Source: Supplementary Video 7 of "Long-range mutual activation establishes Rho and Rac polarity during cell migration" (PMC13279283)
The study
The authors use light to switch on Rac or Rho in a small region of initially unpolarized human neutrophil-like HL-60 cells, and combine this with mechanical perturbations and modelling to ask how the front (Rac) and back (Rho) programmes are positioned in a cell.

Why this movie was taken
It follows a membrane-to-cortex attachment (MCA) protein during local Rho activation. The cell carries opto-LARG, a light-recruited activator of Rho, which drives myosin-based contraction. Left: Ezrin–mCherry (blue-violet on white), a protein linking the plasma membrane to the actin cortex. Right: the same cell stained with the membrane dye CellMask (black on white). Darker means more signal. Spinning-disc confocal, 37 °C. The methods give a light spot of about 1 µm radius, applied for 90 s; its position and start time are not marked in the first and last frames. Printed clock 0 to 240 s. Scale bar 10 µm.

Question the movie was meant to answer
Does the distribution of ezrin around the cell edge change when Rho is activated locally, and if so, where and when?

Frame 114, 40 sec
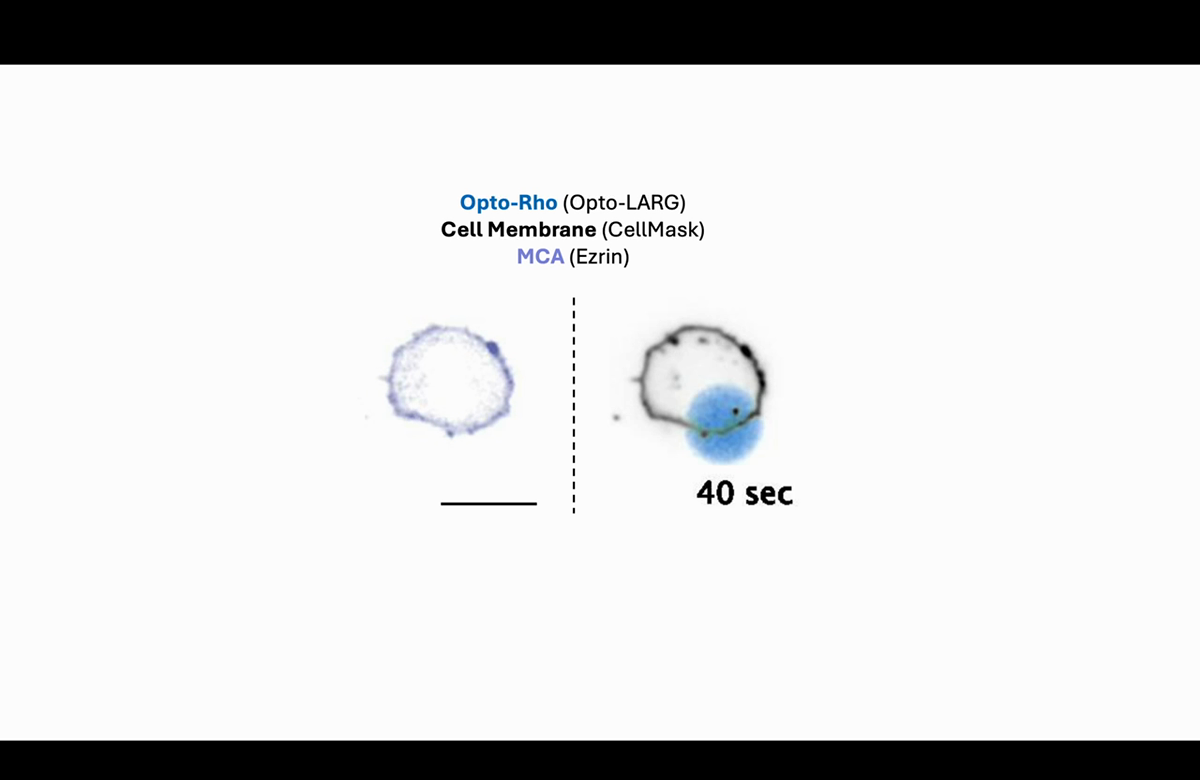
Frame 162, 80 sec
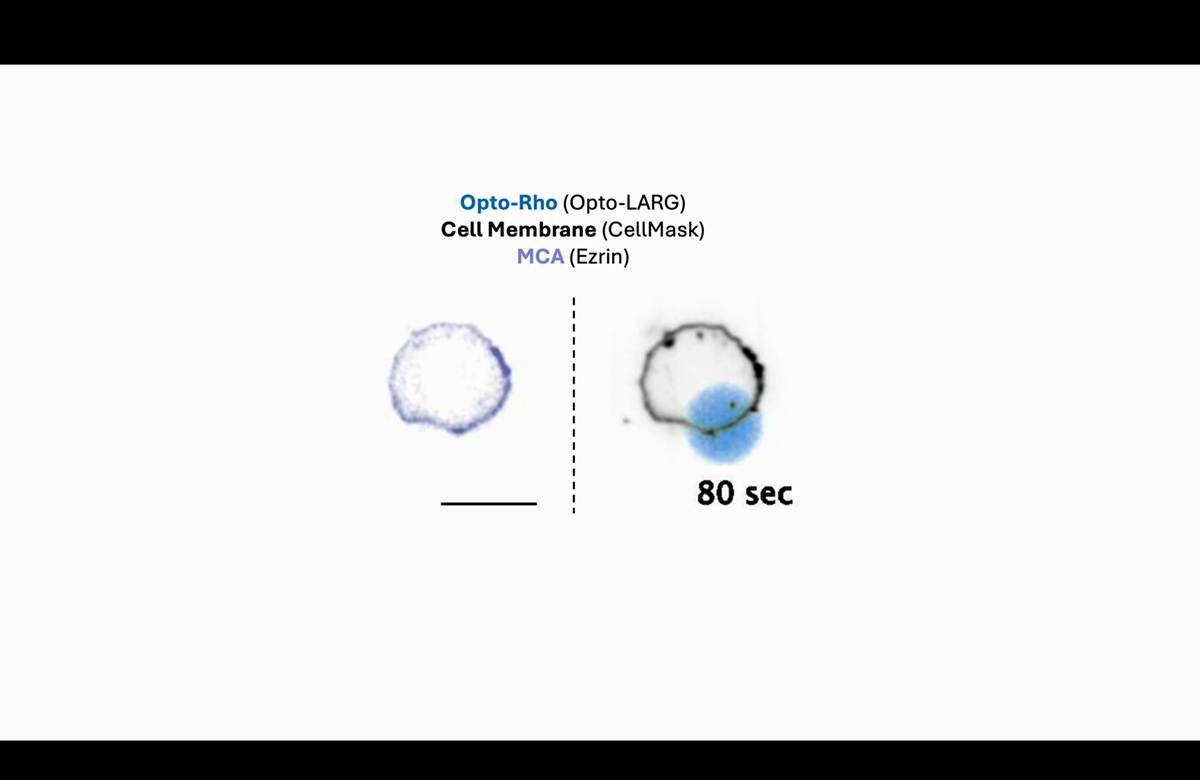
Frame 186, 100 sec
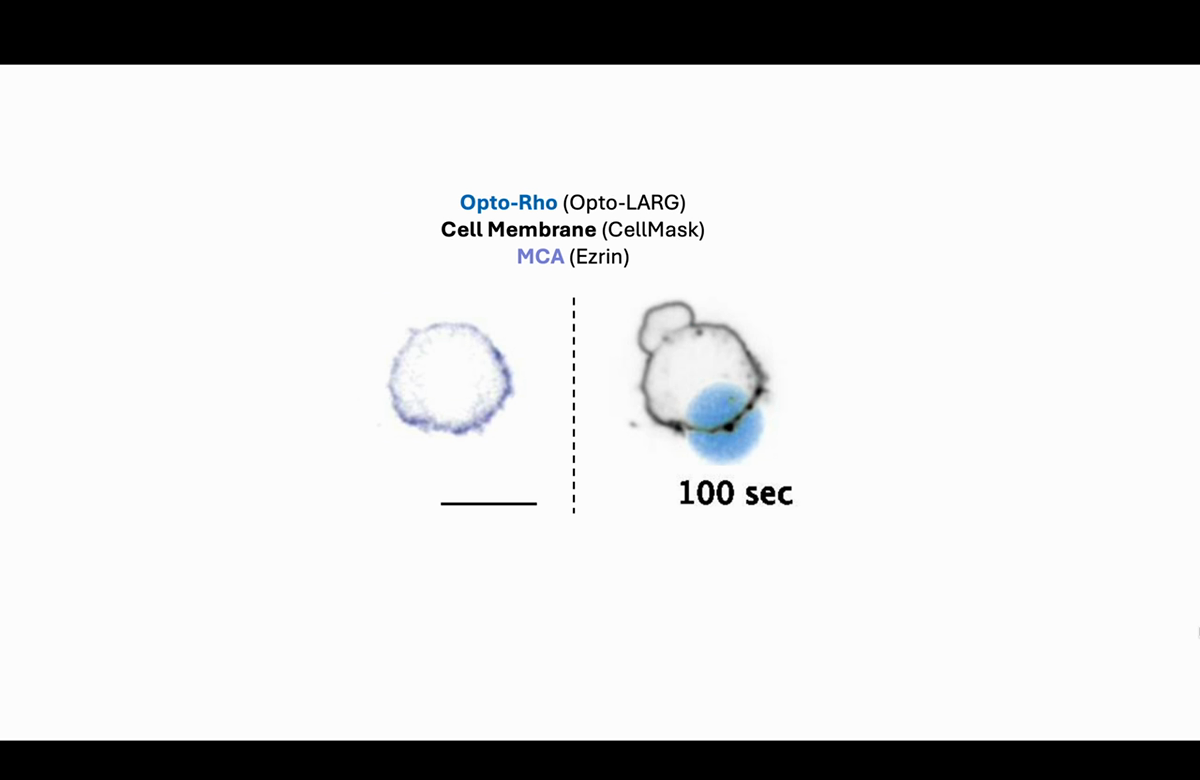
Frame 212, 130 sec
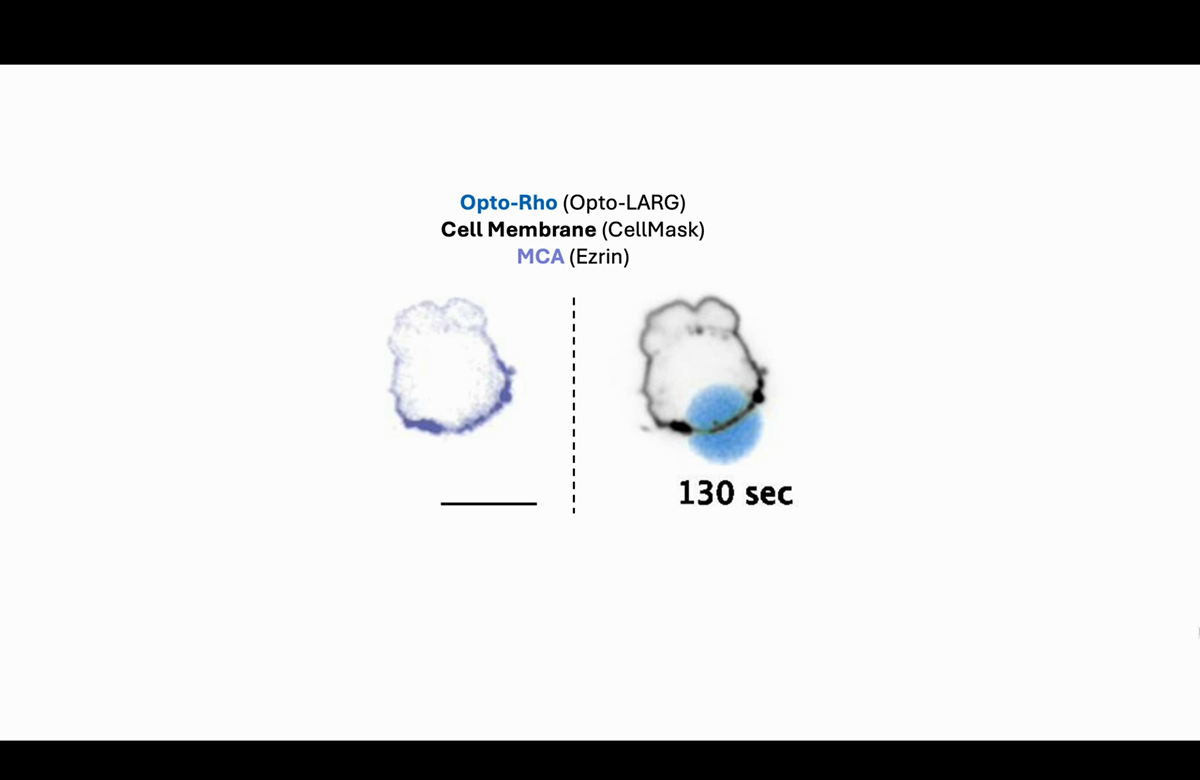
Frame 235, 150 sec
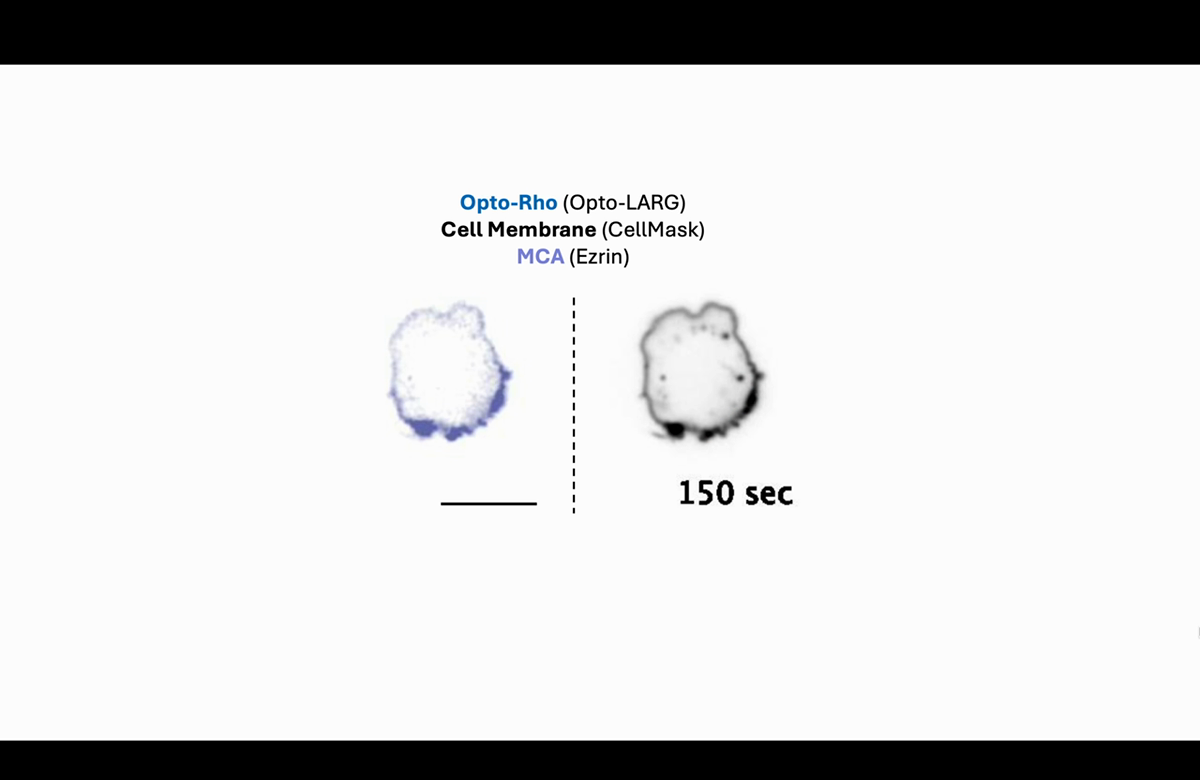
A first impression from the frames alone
Ezrin thins opposite the Rho site before that edge blebs. Frames: opposite the lit edge, the ezrin lining becomes faint and patchy at 80-100 s while CellMask stays continuous and round. A rounded lobe appears there in the next membrane image, a second follows at 120 s, and both carry little ezrin. Established: ezrin tethers membrane to cortex, and weak tethering favours blebs under pressure. Inference: local Rho contraction lowers attachment at a distance, so the loss of tethers sets where the front forms rather than following from it. The early drift began before the light, so the strongest evidence is the steeper loss at 80-100 s.

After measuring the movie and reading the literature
Membrane anchors thin before opposite edge blebs
In one neutrophil-like cell with Rho switched on at one side, the membrane anchor ezrin faded on the far side before the first of two bulges formed there; the paper already reports this far-side loss as an average over 43 cells.

What went against the finding comes first. There is one cell with two lobes, and clear thinning beforehand is seen for one of the two. The reader's strongest evidence, a steeper ezrin loss at 80-100 s, does not separate the light from what came before: the first-lobe arc lost ezrin as fast at 20-40 s, before light, as at 80-100 s. The arc of the second lobe was not unusually thinned by 100 s, and pooling both lobes gives nothing distinctive. CellMask stays continuous but also weakens there, and because the ezrin display is clipped, an assumed background offset shrinks the ratio loss from 0.66 to 0.89. No unlit ezrin cell, fast z-stack or linker rescue was available.

What remains is real. The arc nearly opposite the Rho spot, which becomes the first lobe, drops to about half its early ezrin by 100 s, while the rest of the rim outside the lobes rises to 1.28 and the back to 1.65. The lobe is first visible at 110 s in both channels once the slightly out-of-step panels are re-paired. Bleaching and defocus do not fit, because the back brightens and the far membrane rim sharpens.

The likely biology is that contraction gathers cortex and its linkers towards the Rho site, leaves the far membrane less tethered, and raises pressure that lifts it. In this cell, membrane smoothing and an asymmetry that began before the light probably contribute. That tether loss sets the site is not shown here.

The source paper already makes the claim, citing this movie, with averages that carry far more weight: front and back ezrin in 43 cells, flat before light (Fig. 4h); an ezrin kymograph, blebbing probability against ezrin level and an independent attachment sensor (Extended Data Fig. 5); the kymograph and model again in Extended Data Fig. 8 and Fig. 7. A referee challenged the order of events and the authors replied. Blebs away from the Rho spot appear in three of three cells of two other movies, none with ezrin. The general principle is older: linker gradients and bleb position in Dictyostelium, lowered attachment and more blebs in zebrafish.

The one thing I did not find in print is ezrin aligned to each bleb's onset at its own site, which the paper does for Rac, PIP2 and PIP3. Two lobes with opposite answers cannot supply it.

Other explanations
1. Membrane smoothing: far-side folds and microvilli flatten, removing ezrin-rich membrane from the rim. About 40% as a contributor, 10% alone. For: CellMask falls and the rim narrows; a fold resolves before light; the ratio loss shrinks to 0.89 under an assumed offset. Against: ezrin falls more than CellMask in the display as given.
2. Asymmetry that began before light: about 40% as a contributor, 15% alone. For: the 20-40 s slope equals the 80-100 s slope; the right edge gains ezrin from 30-40 s. Against: averaged cells are flat before light.
3. The bleb begins first, out of plane, and strips ezrin: about 10%. For: haze and a small spike at the upper left of CellMask at 80-100 s; one plane, 10 s. Against: thinning by 60 s with no visible lobe.
4. Bleaching or defocus: under 5%. Against: the back brightens in the same frames and the far CellMask rim sharpens.
(Contributor figures overlap and do not sum to 100.)

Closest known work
PMC13279283 (source, opened): same cell type, experiment and conclusion, in many cells. Nothing in the finding is left as new except ezrin aligned to each bleb's onset at its own site, which two lobes cannot settle.
PMC5532237 (opened): Dictyostelium talin is rear-enriched and inversely related to blebbing; same principle, but in already polarized cells, not induced by local Rho.
PMC2994655 (opened): lowering membrane-cortex attachment in zebrafish progenitors increases blebs; causal but cell-wide.
PMC11378911 (abstract only): Rho activates ERM proteins during endothelial retraction; local, not at a distance.
PMC7588466 (abstract only): actomyosin flow helps confine blebs to the germ-cell front.

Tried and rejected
Panel desynchronisation as the cause of the lead: rejected. Bleaching and defocus: rejected. Display clipping: the direction of ezrin loss survives assumed offsets, the size of the ratio loss does not. Steeper loss under light as evidence: rejected, the pre-light slope is equal. Thinning as predictor of both lobes: not supported, pooled rank 0.18. Far-edge values after 110 s in checks discarded, because the contour follows the blebs. My first version called the second-lobe arc's early ezrin the lowest on the rim and graded the observation 'confirmed'; both are now narrowed.

